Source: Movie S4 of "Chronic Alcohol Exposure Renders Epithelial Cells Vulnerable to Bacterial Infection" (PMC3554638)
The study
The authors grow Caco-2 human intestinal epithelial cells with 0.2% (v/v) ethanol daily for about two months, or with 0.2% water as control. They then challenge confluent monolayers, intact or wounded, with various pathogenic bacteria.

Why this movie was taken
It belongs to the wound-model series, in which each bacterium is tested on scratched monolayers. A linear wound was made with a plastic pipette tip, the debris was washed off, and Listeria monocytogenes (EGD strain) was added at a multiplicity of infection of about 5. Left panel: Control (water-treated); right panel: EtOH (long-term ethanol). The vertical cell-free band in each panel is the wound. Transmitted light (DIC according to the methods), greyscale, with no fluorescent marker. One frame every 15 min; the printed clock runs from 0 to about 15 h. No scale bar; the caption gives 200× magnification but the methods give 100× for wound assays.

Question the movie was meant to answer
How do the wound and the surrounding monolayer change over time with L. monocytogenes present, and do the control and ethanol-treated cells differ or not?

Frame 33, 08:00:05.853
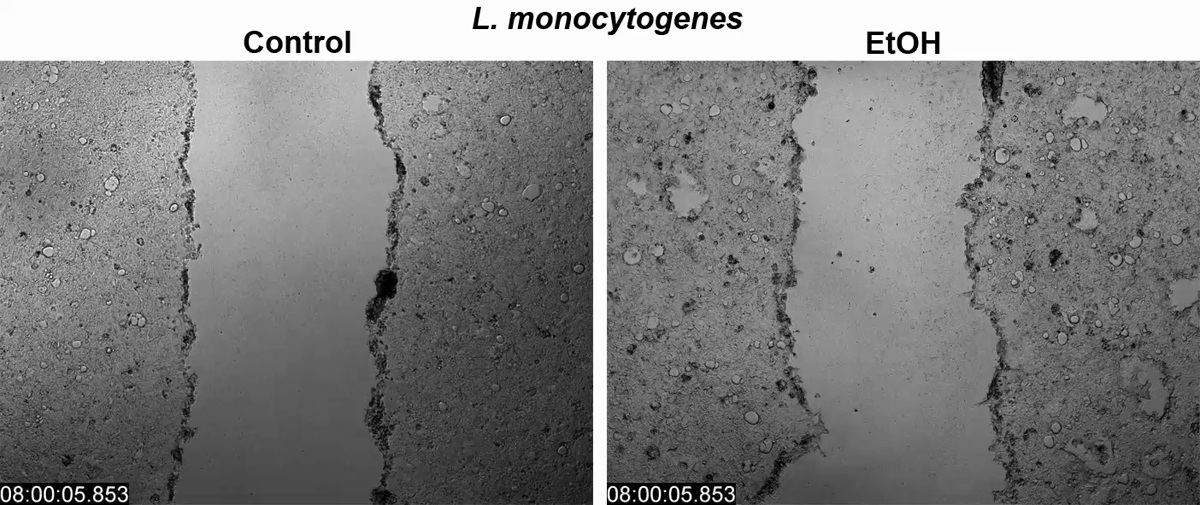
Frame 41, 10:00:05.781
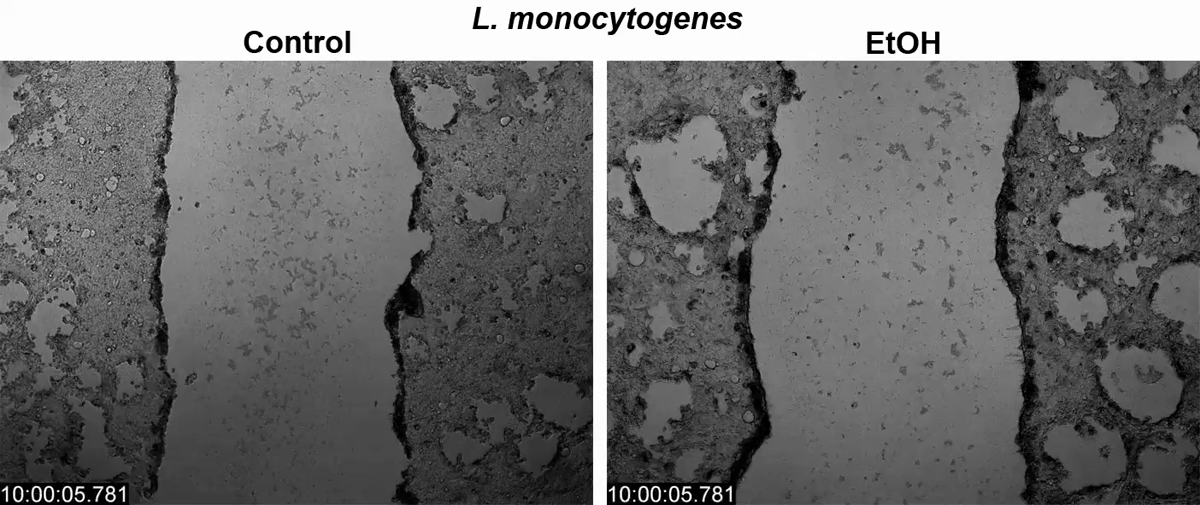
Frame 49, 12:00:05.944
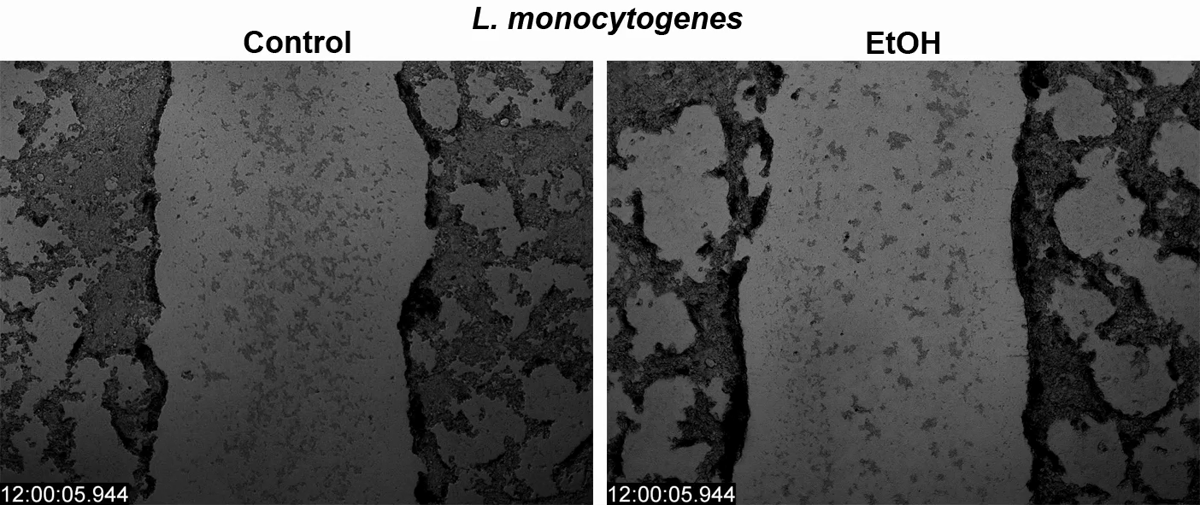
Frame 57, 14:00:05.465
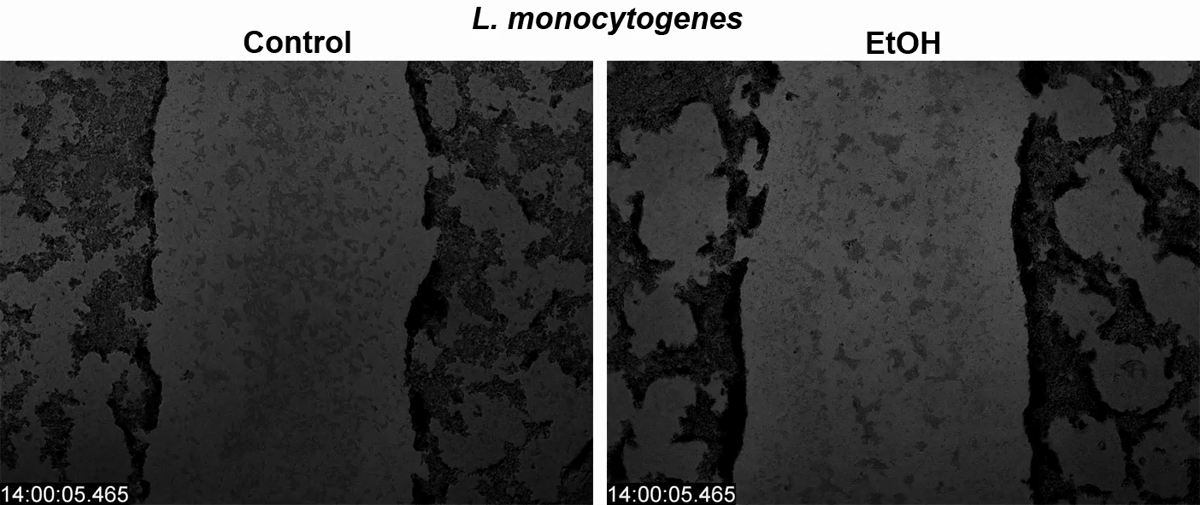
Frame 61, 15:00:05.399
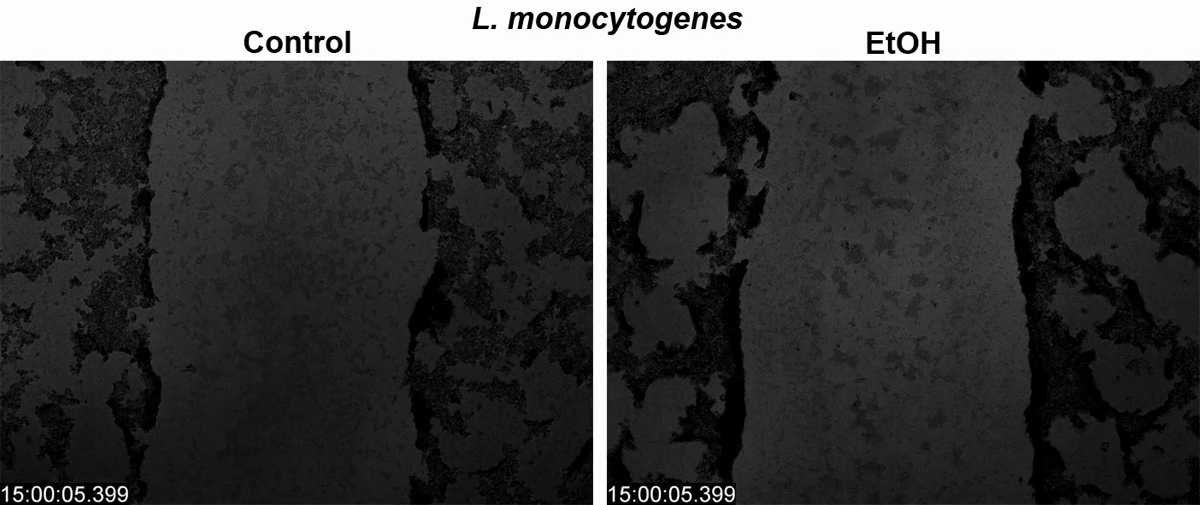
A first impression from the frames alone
Holes that open early become round with thick rims, while holes that open late stay ragged and beaded, even within one sheet. Seen: ethanol-treated holes opening around 7:00 to 8:00, and the first control hole, round up and gather dark rims. Most control holes opening after about 8:45 stay ragged, beaded and thin-edged, although the control wound margin itself is thick and smooth. Inference: the tissue passes from a contractile, cohesive state that recoils around a hole, resembling the active dewetting described for other cell sheets, to a state in which cells drop out individually. Hole shape would then record when the tissue lost contractility or cell-cell cohesion, and need not report an ethanol-specific form of death.

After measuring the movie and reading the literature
Late holes in infected gut-cell sheets barely stretch
In one wounded control sheet of gut cells infected with Listeria, surrounding tissue pulled back from most holes that opened early but hardly at all from the 7 that opened last; the alcohol-treated sheet had no equally late holes, and late holes in an unwounded sheet often still pulled open.

The first reader proposed that holes opening early in these Listeria-infected sheets become round and thick-rimmed, late ones stay ragged, and that this records when the tissue lost its pull, independently of ethanol. The tests that would prove the cause (myosin inhibition, tension or cohesion measurements, death dye in the wounded sheets, matching for crowding) do not exist in these data, and the simplest shape test went against the claim: roundness at matched age is not reliably related to opening time, and not at all in the ethanol panel. Early growth in area is also unrelated to it.

The visual contrast is nevertheless real, with exceptions. Late control holes are less solid in outline (10 holes), and rims stand out less in both panels, though dimming makes the rim measure insecure.

Tracking tissue texture outside the holes is more informative. Tissue is carried outward around most early holes, at roughly one pixel per 15 minutes, while random points read near zero. This falls with opening time in the wounded control sheet (19 holes, rho -0.73): 7 of 7 opening at frame 44 or later move 0.54 or less, against 8 of 9 opening at frames 37-40 at 0.67 or more. The ethanol sheet shows the same sign (13 holes, rho -0.67), but rests on few low values and has no hole opening after frame 39. At overlapping times, 6 ethanol and 9 control holes show no sign of greater ethanol recoil, a comparison I did not test formally.

The control scratch margin slows over the same hours as its holes. The ethanol margin does not match: it still moves fast at frame 41, after some ethanol holes already read low. Local crowding is therefore a serious rival.

The intact-sheet movie reverses the order of treatments, control opening first, which argues against a purely ethanol-specific form of damage. But its trend is not significant (ethanol -0.54, control -0.03), and 5 of its 8 late holes still recoil. Dead cells first line holes and later spread through the tissue, with the near-far order even reversing in the control. Whether death ends the recoil is inference.

So recoil that fades is seen in one wounded control sheet, weaker in one ethanol sheet, and unconfirmed elsewhere. Each condition is one field.

The paper plots wound area and total dye; Fig 4G lets the contrast be seen, and the passages read do not discuss it. Recoil-driven hole opening is known from uninfected smooth muscle sheets (PMC10008632). What remains new is the infected setting and the fall with opening time.

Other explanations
1) Crowding, geometry and merging (30%). For: late holes open among existing gaps, tension may already be released; many merge within 4-7 frames; low EtOH values occur while the margin still moves fast, and at least one low hole lies beside the margin. Against: the control margin itself, facing open space, also stalls. Not tested by matching distance to neighbours.
2) Different nucleation: early holes from focal sites or domes, late ones from scattered death (15%). For: some early holes begin at blisters or debris; scattered dye late in S7 EtOH. Does not explain margin slowing.
3) Ethanol-specific behaviour (5%). For: the earliest holes in the main movie are EtOH and the latest are all control, so treatment and time are partly confounded. Against: trend within 19 control holes; no visible difference at overlapping times; reversed order in S7.
4) Artefact of dimming, texture segmentation or loss of tracks (5%). Could produce the rim result; does not readily give directed outward motion with random points near 0, although correlation failures were dropped and may bias towards trackable tissue.

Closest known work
PMC10008632 (opened) is the nearest opened: contractility opens holes in smooth muscle sheets, modelled as brittle fracture then active dewetting, slowed by blebbistatin. Same: holes enlarge by tissue recoil. New here: infected epithelium, and recoil falling with opening time (established in the wounded sheets only).
Abstract only: PMC5490010, toxin-induced tunnels in single endothelial cells as cellular dewetting; PMC8230121, streptococcal plasminogen activation and keratinocyte wound retraction; PMC9257086, mechanical extrusion of infected cells; PMC6363384, uneven Listeria spread. None of six title/abstract searches returned hole recoil against opening time in an infected sheet.

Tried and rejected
Roundness as readout: failed within EtOH, non-significant elsewhere. Area growth by 0.75 h versus opening time: null. First segmentation of S7 control gave false holes in low-texture tissue; tracks were then hand-selected. Dense optical flow returned nothing, replaced by block matching. One S7 control track (opening frame 25, motion 0.04) looks like a blister false start but was left in. Two of 15 EtOH holes gave no motion value. Withdrawn from the first version: that both panels' late holes lose recoil alike, that margin and holes fade together in both, and that isolated late holes were shown to stall.

